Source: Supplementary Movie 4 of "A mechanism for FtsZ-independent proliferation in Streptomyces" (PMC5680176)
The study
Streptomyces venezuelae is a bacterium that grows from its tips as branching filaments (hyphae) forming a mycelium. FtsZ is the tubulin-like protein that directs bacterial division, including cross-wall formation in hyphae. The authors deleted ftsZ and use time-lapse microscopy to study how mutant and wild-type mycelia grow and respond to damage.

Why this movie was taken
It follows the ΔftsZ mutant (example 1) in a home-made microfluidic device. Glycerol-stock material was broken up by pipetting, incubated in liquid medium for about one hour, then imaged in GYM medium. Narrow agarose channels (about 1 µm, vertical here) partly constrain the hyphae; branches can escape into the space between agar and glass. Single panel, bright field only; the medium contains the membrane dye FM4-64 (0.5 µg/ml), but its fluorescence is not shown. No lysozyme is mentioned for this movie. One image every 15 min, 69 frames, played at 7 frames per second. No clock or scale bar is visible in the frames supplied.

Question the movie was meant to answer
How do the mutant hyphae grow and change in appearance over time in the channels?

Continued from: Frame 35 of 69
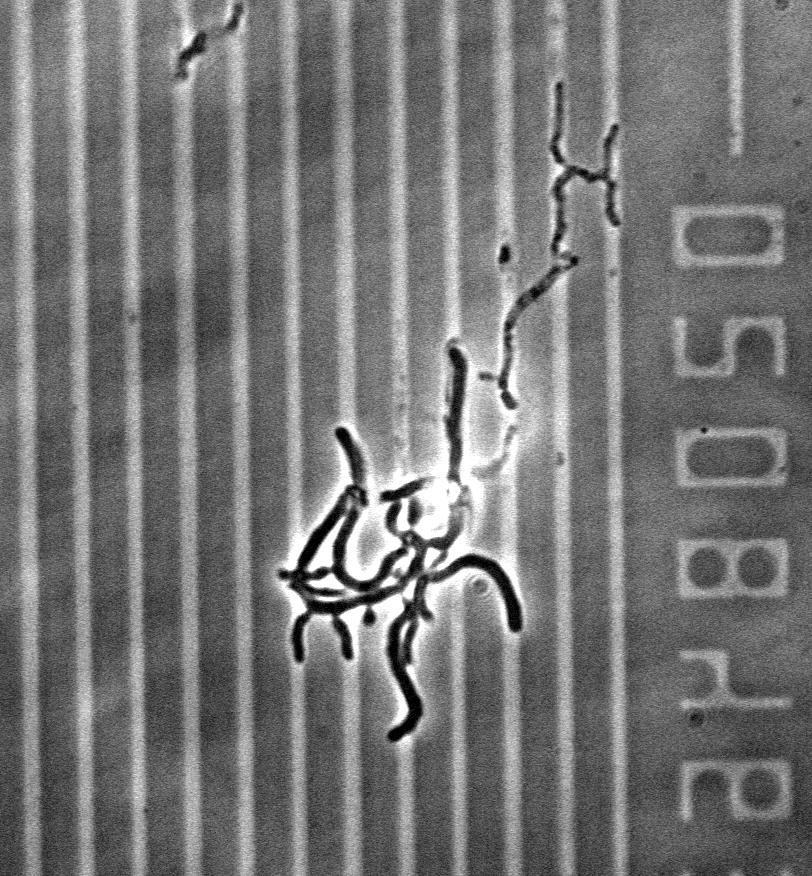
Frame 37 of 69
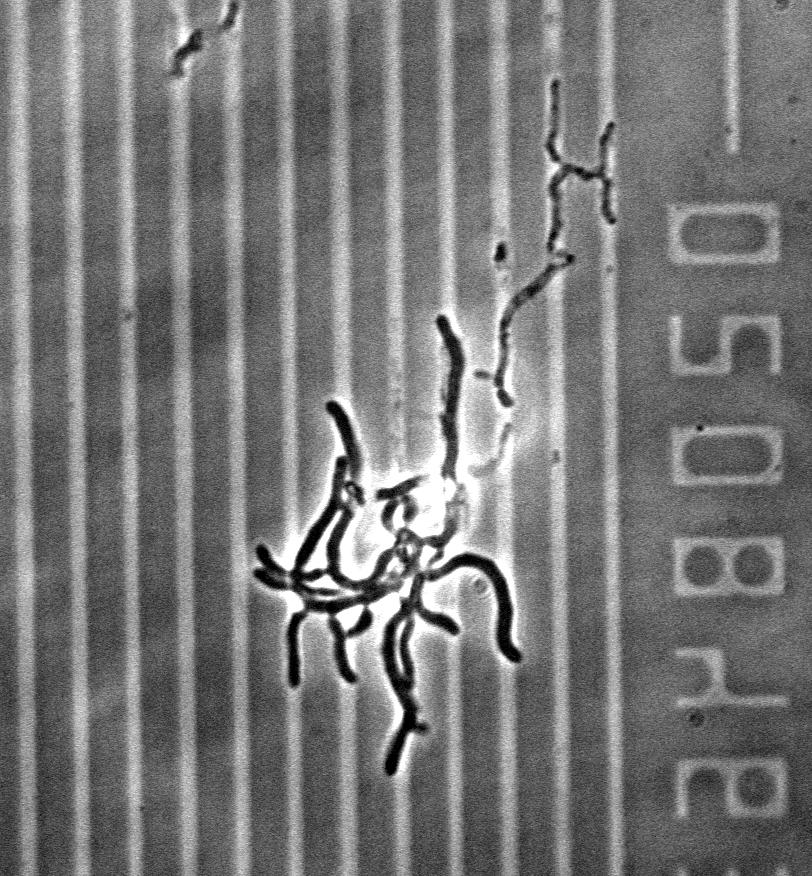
The surviving pocket keeps growing by polar extension plus new tips, and established outer tips add roughly 1.5-2 µm in 30 minutes, matching the previous pace. The lower leading hypha shows branching most clearly: a slight bulge on the convex side of its bend becomes a short spike, a few micrometres behind the tip. The strand growing alongside still ended short of that bend when the bulge appeared, so the spike is probably a new branch. In wild-type *Streptomyces*, DivIVA gathers at such curved membrane and marks branch sites.

Earlier nubs are now elongating branches: two fan outward from the curl's outer corner and another leaves the lower hypha's base. A third, under the curl, meets its neighbour, but contact does not show fusion. Another tip emerges beyond the upper crossing.

No growing hypha visibly empties, and the long branched hypha stays idle. Branching and sustained growth here do not require FtsZ.

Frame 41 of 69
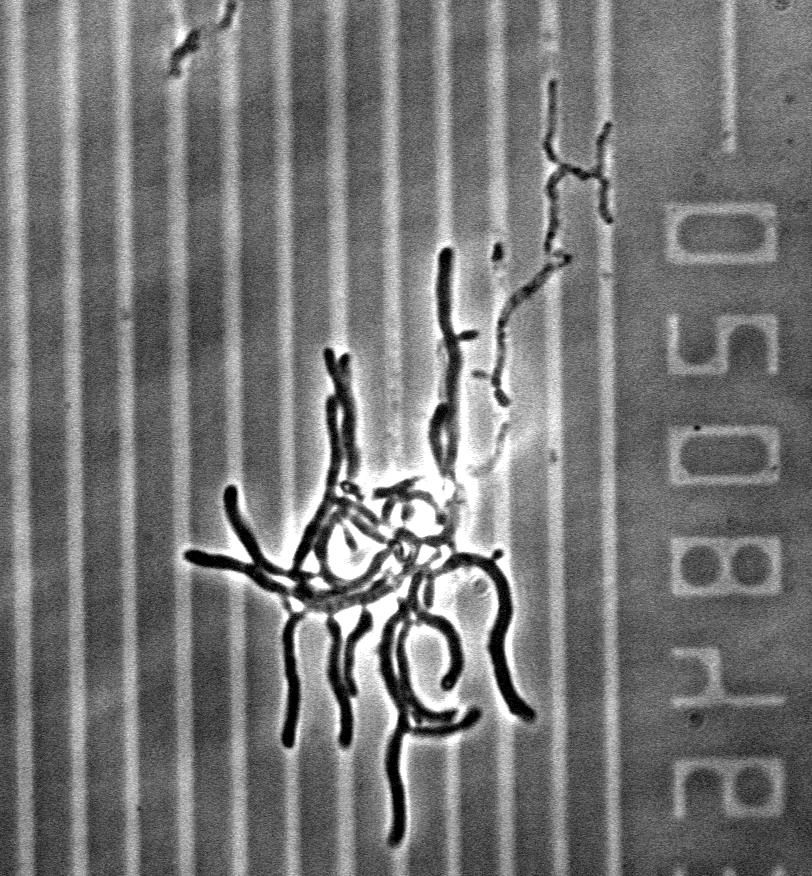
The ΔftsZ mycelium is now in full vegetative growth, with the longest tips each adding roughly 3.5-4 µm in this hour, similar to the previous rate. Tip number keeps rising too. The spike on the lower hypha elongates sideways into a branch several micrometres long, while the strand alongside reaches the bend later and turns to follow it, supporting my reading of the spike as a separate branch.

New spikes emerge on the convex bend of the right-hand hypha and several micrometres behind the tip of the upper one. One upper-left hypha ends in two tips by frame 40; in other *Streptomyces* work, the tip polarisome can split and seed a branch just behind the apex, though a strand lying alongside could look similar.

The branch that met its neighbour under the curl now grows along it, so that contact did not stop it. New strands also fill the crowded centre. No growing hypha visibly empties, and the old branched hypha stays idle.

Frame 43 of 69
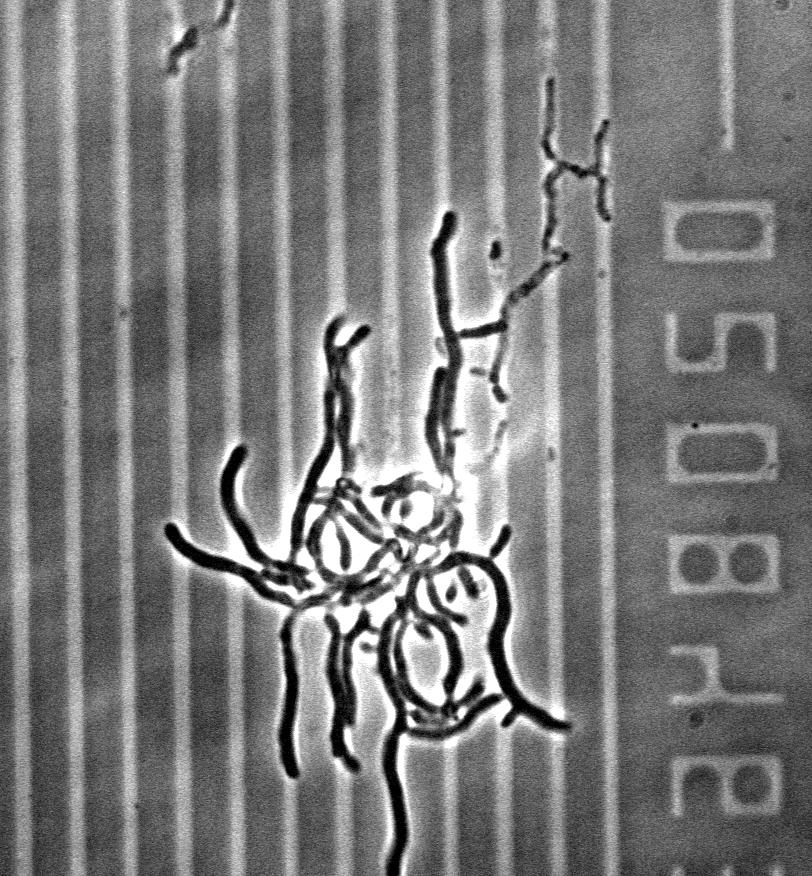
The ΔftsZ mycelium is filling in as well as spreading: established tips keep adding about 1.5-2 µm in 30 minutes while new branches open along older hyphae. Both spikes noted at frame 41 are now confirmed as branches. The one on the upper hypha lengthens at close to full tip speed until it reaches the old idle hypha, which shows no regrowth on contact.

The right-hand hypha shows how quickly a branch can follow a turn. Its tip swings sideways, a bulge appears on the outer side of the bend by frame 42, and this is now a spike about 3 µm behind the tip. DivIVA left on or gathering at the curved membrane probably seeds it. New nubs also appear under the arch and within the lower loop; some look detached, probably because their bases are out of focus.

The upper-left paired tips diverge, so each has its own active polarisome. No growing hypha visibly empties.

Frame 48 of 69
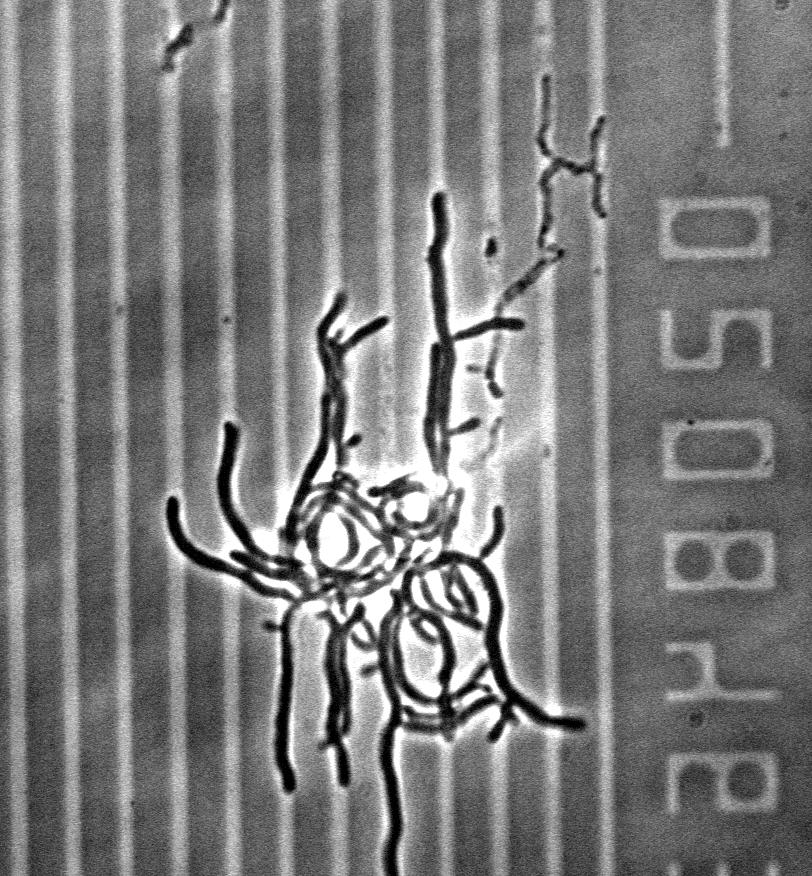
The mycelium grows at full speed for 15 more minutes, then its tip growth stops almost everywhere within a single interval. To frame 44, established tips gain up to 1.2 µm, side branches lengthen, and new nubs appear on the lower-left hypha, the strand beside it and the upper-left pair. The branch that reached the old idle hypha crosses it, so contact did not block its tip. By frame 45 most tips have stopped, and several pointing in opposite directions stand about 0.3 µm behind their frame 44 positions. They recover a little by frame 46 and then hold still to frame 48.

A halt and slight recoil shared by tips pointing in every direction suggests a sudden fall in turgor, not crowding or tip-by-tip polarisome loss. In the FM4-64 view of this same field (Supplementary Movie 5), patches in the centre and a stretch of the tall upper hypha become very bright at frame 45, so membranes are probably failing there. A local rupture could lower pressure through connected cytoplasm, followed by partial resealing. Another mycelium, apparently filmed in the same run, keeps extending over these frames, which argues against a general failure of the medium. The hyphae stay dense here, so nothing in bright field yet looks lysed.

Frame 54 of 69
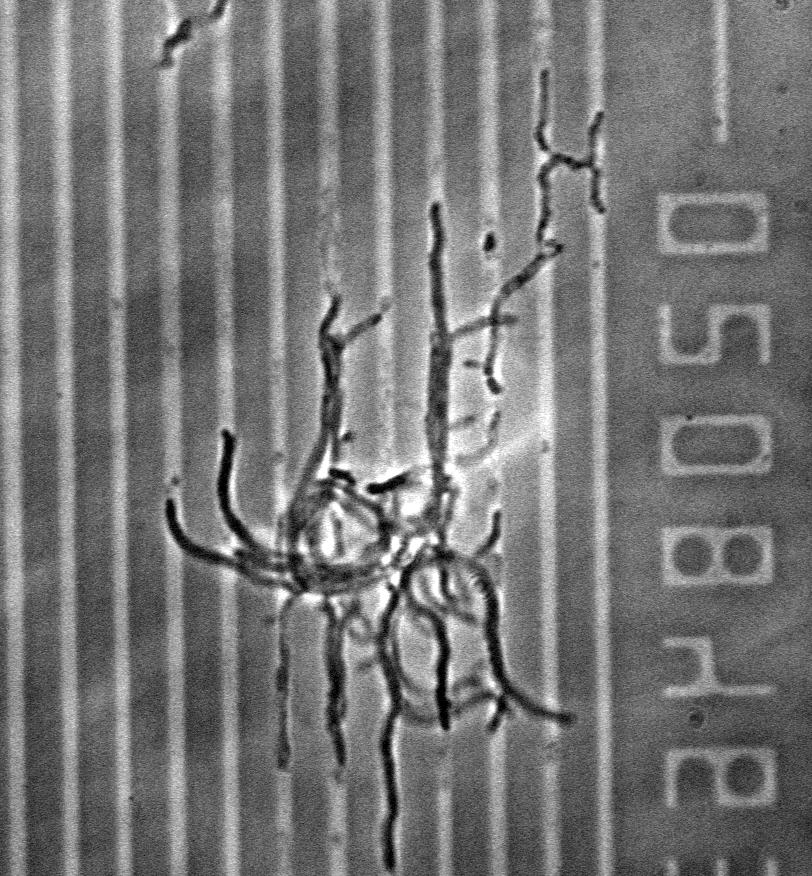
Much of the mycelium dies over this interval, so the stall at frame 48 now looks like the start of collapse. At frame 49 tips pointing in opposite directions pull back by about 0.2-0.7 µm, up to most of a hypha's width, while the hyphae are still dense, and then creep back a little further. Shortening without paling suggests lost turgor, with the stretched wall recoiling elastically.

Material then leaves through the tips. At frame 52 small faint bodies appear just beyond several of them, and by frames 53-54 a thin, mottled outline fills the channel beyond an upper-left tip. Paling follows, faint at frame 52 and rapid by 54: the central tangle and many branches fade, and the lower-left hypha thins into a patchy strand. The growing tip, where wall is youngest, is probably where many hyphae burst.

Contrast lags behind membrane failure. In the FM4-64 view of this field (Supplementary Movie 5), the centre floods with dye at frame 49, streaks stretch along the channels from the tips by frame 50, and the inner left-hand hypha's membrane is in pieces by then although it still looks dense here at frame 54. Remaining density on the left and in the loop is therefore no sign of survival. The two very dense short pieces at the centre are the original parent segment and stub, re-emerging as the tangle fades.

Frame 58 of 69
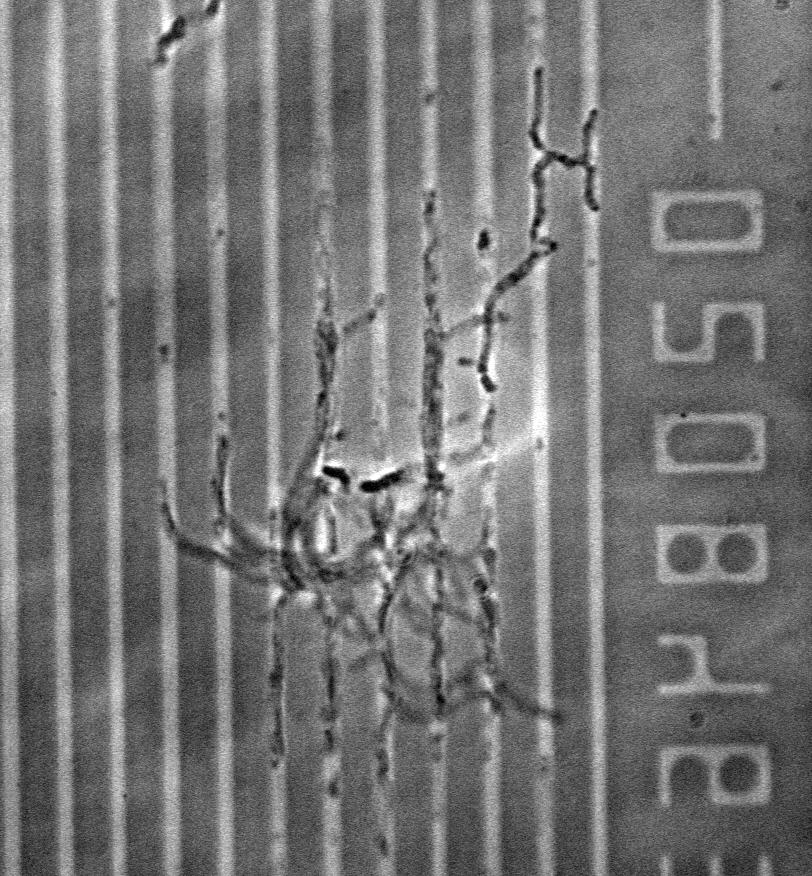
The ΔftsZ mycelium loses its remaining density hypha by hypha. The longest lower hypha and both left-hand tips fade strongly by frame 55, the loop strand stays dense at frame 55 and turns patchy at 56, and the tall upper hypha breaks up by frames 57-58. Most go within one or two intervals. This order describes how long contents linger, not when each hypha failed: in the FM4-64 view of this field (Supplementary Movie 5) membranes had already fragmented in several of them by frames 50-52. Clotted cytoplasm probably held its contrast for a while and then dispersed, so the staggering is weak evidence for isolated compartments.

Wall outlines largely persist as pale, beaded strands, so the cell wall probably remains around coagulated residue. Thin, mottled material in the channels beyond several former tips is probably extruded membrane and cytoplasm.

Only two short central pieces stay very dense and sharply bounded. They are the original parent segment and the stub, the stub displaced by just over 1 µm. Both took the dye solidly from the first frame and never grew, so they were probably dead throughout and are not segments sealed off during this collapse. The old idle hypha is unchanged.

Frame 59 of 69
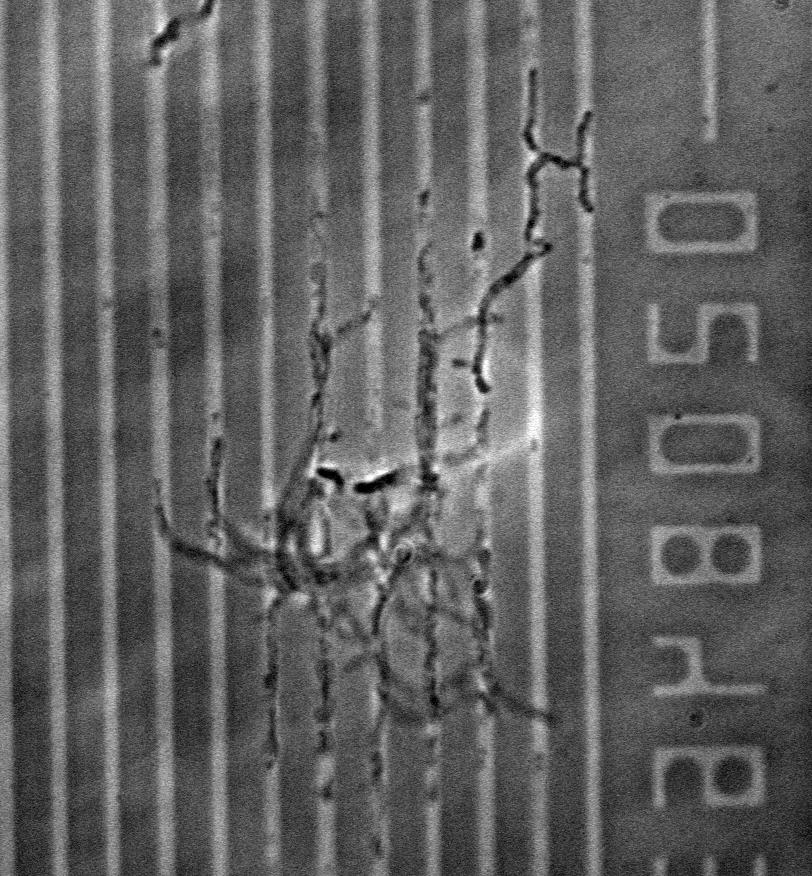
The ΔftsZ mycelium is now mostly past lysis, and over these 15 minutes its remains settle rather than collapse further. The clearest change is at the upper-left hypha, where the mottled material lying in the channel beyond the former tip becomes fainter and its outline less continuous. Because it lies ahead of where the tip stopped, it is probably membrane and cytoplasm pushed out at lysis, not hyphal wall, and it is dispersing; dimmer illumination in this frame exaggerates the effect. Behind it, the hypha itself stays beaded. The tall upper hypha and the lower strands stay patchy, with no regained density.

The two short central pieces, the original parent segment and stub, keep their length, density and sharp ends beside emptied neighbours. They looked much the same before the mycelium grew, so their persistence fits dead, coagulated contents and gives no support for a seal made during the collapse. The curved left-hand hyphae keep some grey content but do not extend, and the old idle hypha is unchanged.

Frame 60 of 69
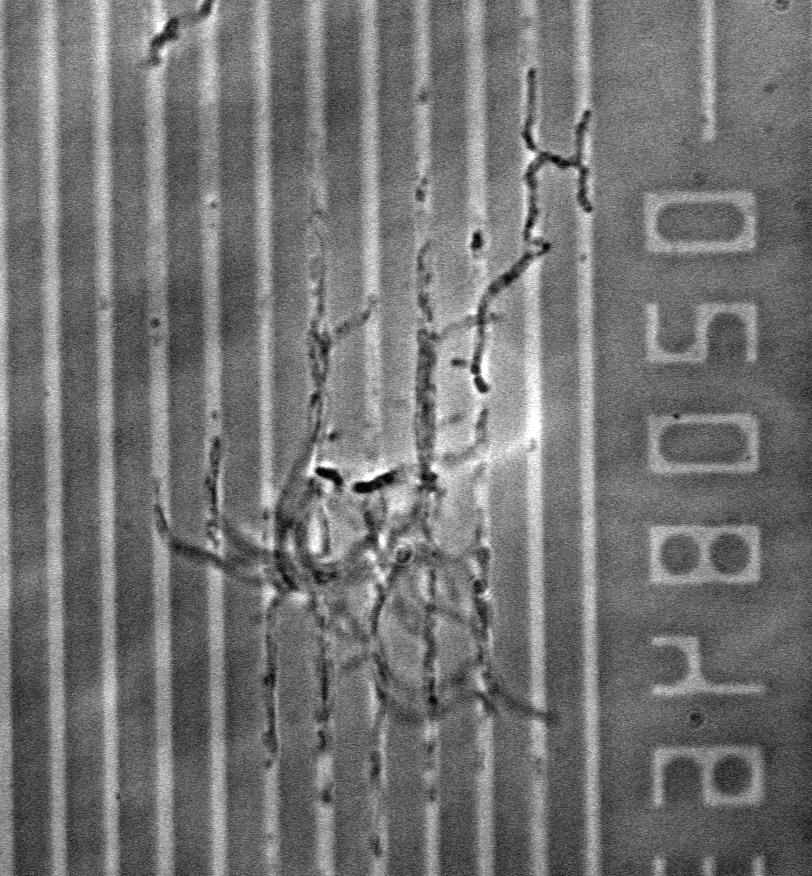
The lysed ΔftsZ mycelium stays essentially as it was over these 15 minutes: no hypha regains density, no tip advances, and no further large segment visibly empties. The wall outlines persist, and small clumps inside several emptied strands shift or change shape by no more than about a hypha's width. That would fit loose, coagulated residue settling inside open wall tubes rather than living, membrane-bound cytoplasm, though a slight focus change could produce some of it.

The two short central pieces, the old parent segment and stub, again keep their length, darkness and sharp ends beside pale neighbours. They have not changed through growth or collapse, which is what fixed, dead contents would do. The curved left-hand hyphae remain grey and still, and the old idle hypha is unchanged. Resumed tip growth anywhere would be the evidence for a survivor, and there is none.

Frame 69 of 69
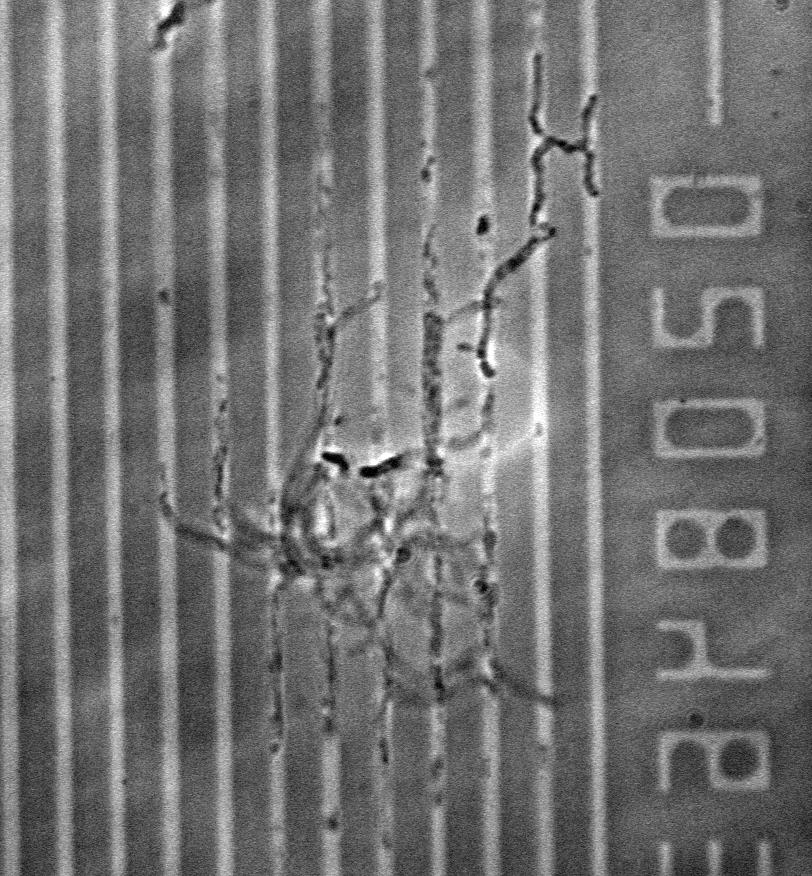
The ΔftsZ mycelium shows no recovery over the final 2 h 15 min: no tip advances, no branch appears and no emptied hypha regains density. The remaining contents only degrade and settle slowly. The loop strands and lower hyphae become somewhat fainter and more broken, and small clumps shift along their tracks, while the wall outlines hold. This fits enzymes breaking down or dispersing cytoplasm within a more durable peptidoglycan wall, although small focus changes contribute.

The two short central pieces stay dense and sharply ended throughout. They are the parent segment and stub present at the start, and 17 hours without growth in the same medium that fed their neighbours makes death far likelier than dormancy. The old branched hypha never grew and never paled either, a reminder that density is not viability.

Overall, growth and branching proceeded without FtsZ before lysis took the whole living mycelium, leaving no sealed survivor that regrew. With no wild type in this movie, it cannot show whether missing cross-walls spread that collapse.

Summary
*Streptomyces* hyphae extend by wall synthesis at their tips, driven outward by turgor, and multiply by forming new tips along older flanks. Without FtsZ they lack normal cross-walls. Here most of the sheared ΔftsZ material never grew, but two short branches on one dense fragment extended slowly from the first hour, about 0.5 µm an hour, and sped up gradually. A new outgrowth appeared by 3.5-3.75 h, and at least three free tips by 5.5 h. From about 7 h, tips advanced roughly 2-3 µm an hour, rising to about 4 µm, and branched repeatedly, often on convex bends. Tip extension stopped almost everywhere between 10.75 and 11 h, with a slight recoil, and at 12 h tips pulled back further while still dense, suggesting turgor loss. Small bodies appeared beyond several tips at 12.75 h, and hyphae paled from then until about 14.25 h, leaving beaded wall outlines. No regrowth followed by 17 h. The old branched hypha neither grew nor paled.

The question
The movie answers the descriptive question clearly for this one example. ΔftsZ hyphae start slowly, grow and branch vigorously, then arrest and lyse. Frames 1-23 show slow growth building up, 24-44 fast growth, 45-48 arrest, 49 retraction, 52-58 release and loss of contents, and 58-69 no recovery. Channels guide some tips, while others cross between them.

Supplementary Movie 5 shows this same field in FM4-64. It puts the first membrane failure at frame 45, in the centre and the tall upper hypha, and wide flooding with streaks from the tips at frames 49-50, well before bright-field paling. A second mycelium of the series without visible cross-walls, filmed apparently in the same run, grew until about frame 50, then flooded with dye and lysed too. So the medium did not fail everywhere at once, and the trigger looks local. Mycelia with clear cross-walls in another movie of the series did not collapse wholesale over 121 frames; its file label does not match its contents, so that comparison is only suggestive. Spread through undivided cytoplasm fits best but is not proved; FM4-64 or light damage could contribute.

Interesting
1. The two pieces still dense at the end are the parent segment and stub of frame 1, the stub pushed just over 1 µm aside after growing tips reached it from frame 29. Both took FM4-64 solidly from the start, so they were probably dead. The living branches stood on that dead parent, so something closed their bases without FtsZ. In S. coelicolor, cross-membranes form without FtsZ and some block GFP diffusion [PMC4909990]. Photobleaching GFP across a branch base, with electron microscopy, would test this.

2. All tips stopped together, yet the mycelium descends from two separate branches. If each was sealed from the parent, they should not share turgor. Either they are joined at the base or a local signal, such as lytic products from a burst neighbour, reached both. Cytoplasmic GFP and one laser-cut hypha, at one-minute intervals, would separate these.

3. A new branch followed an emptied hypha's track and, by frame 35, nearly reached its end. It could be reusing the old wall as a tube or merely sharing its channel. I am undecided; two-step wall labelling with confocal or electron microscopy would tell.

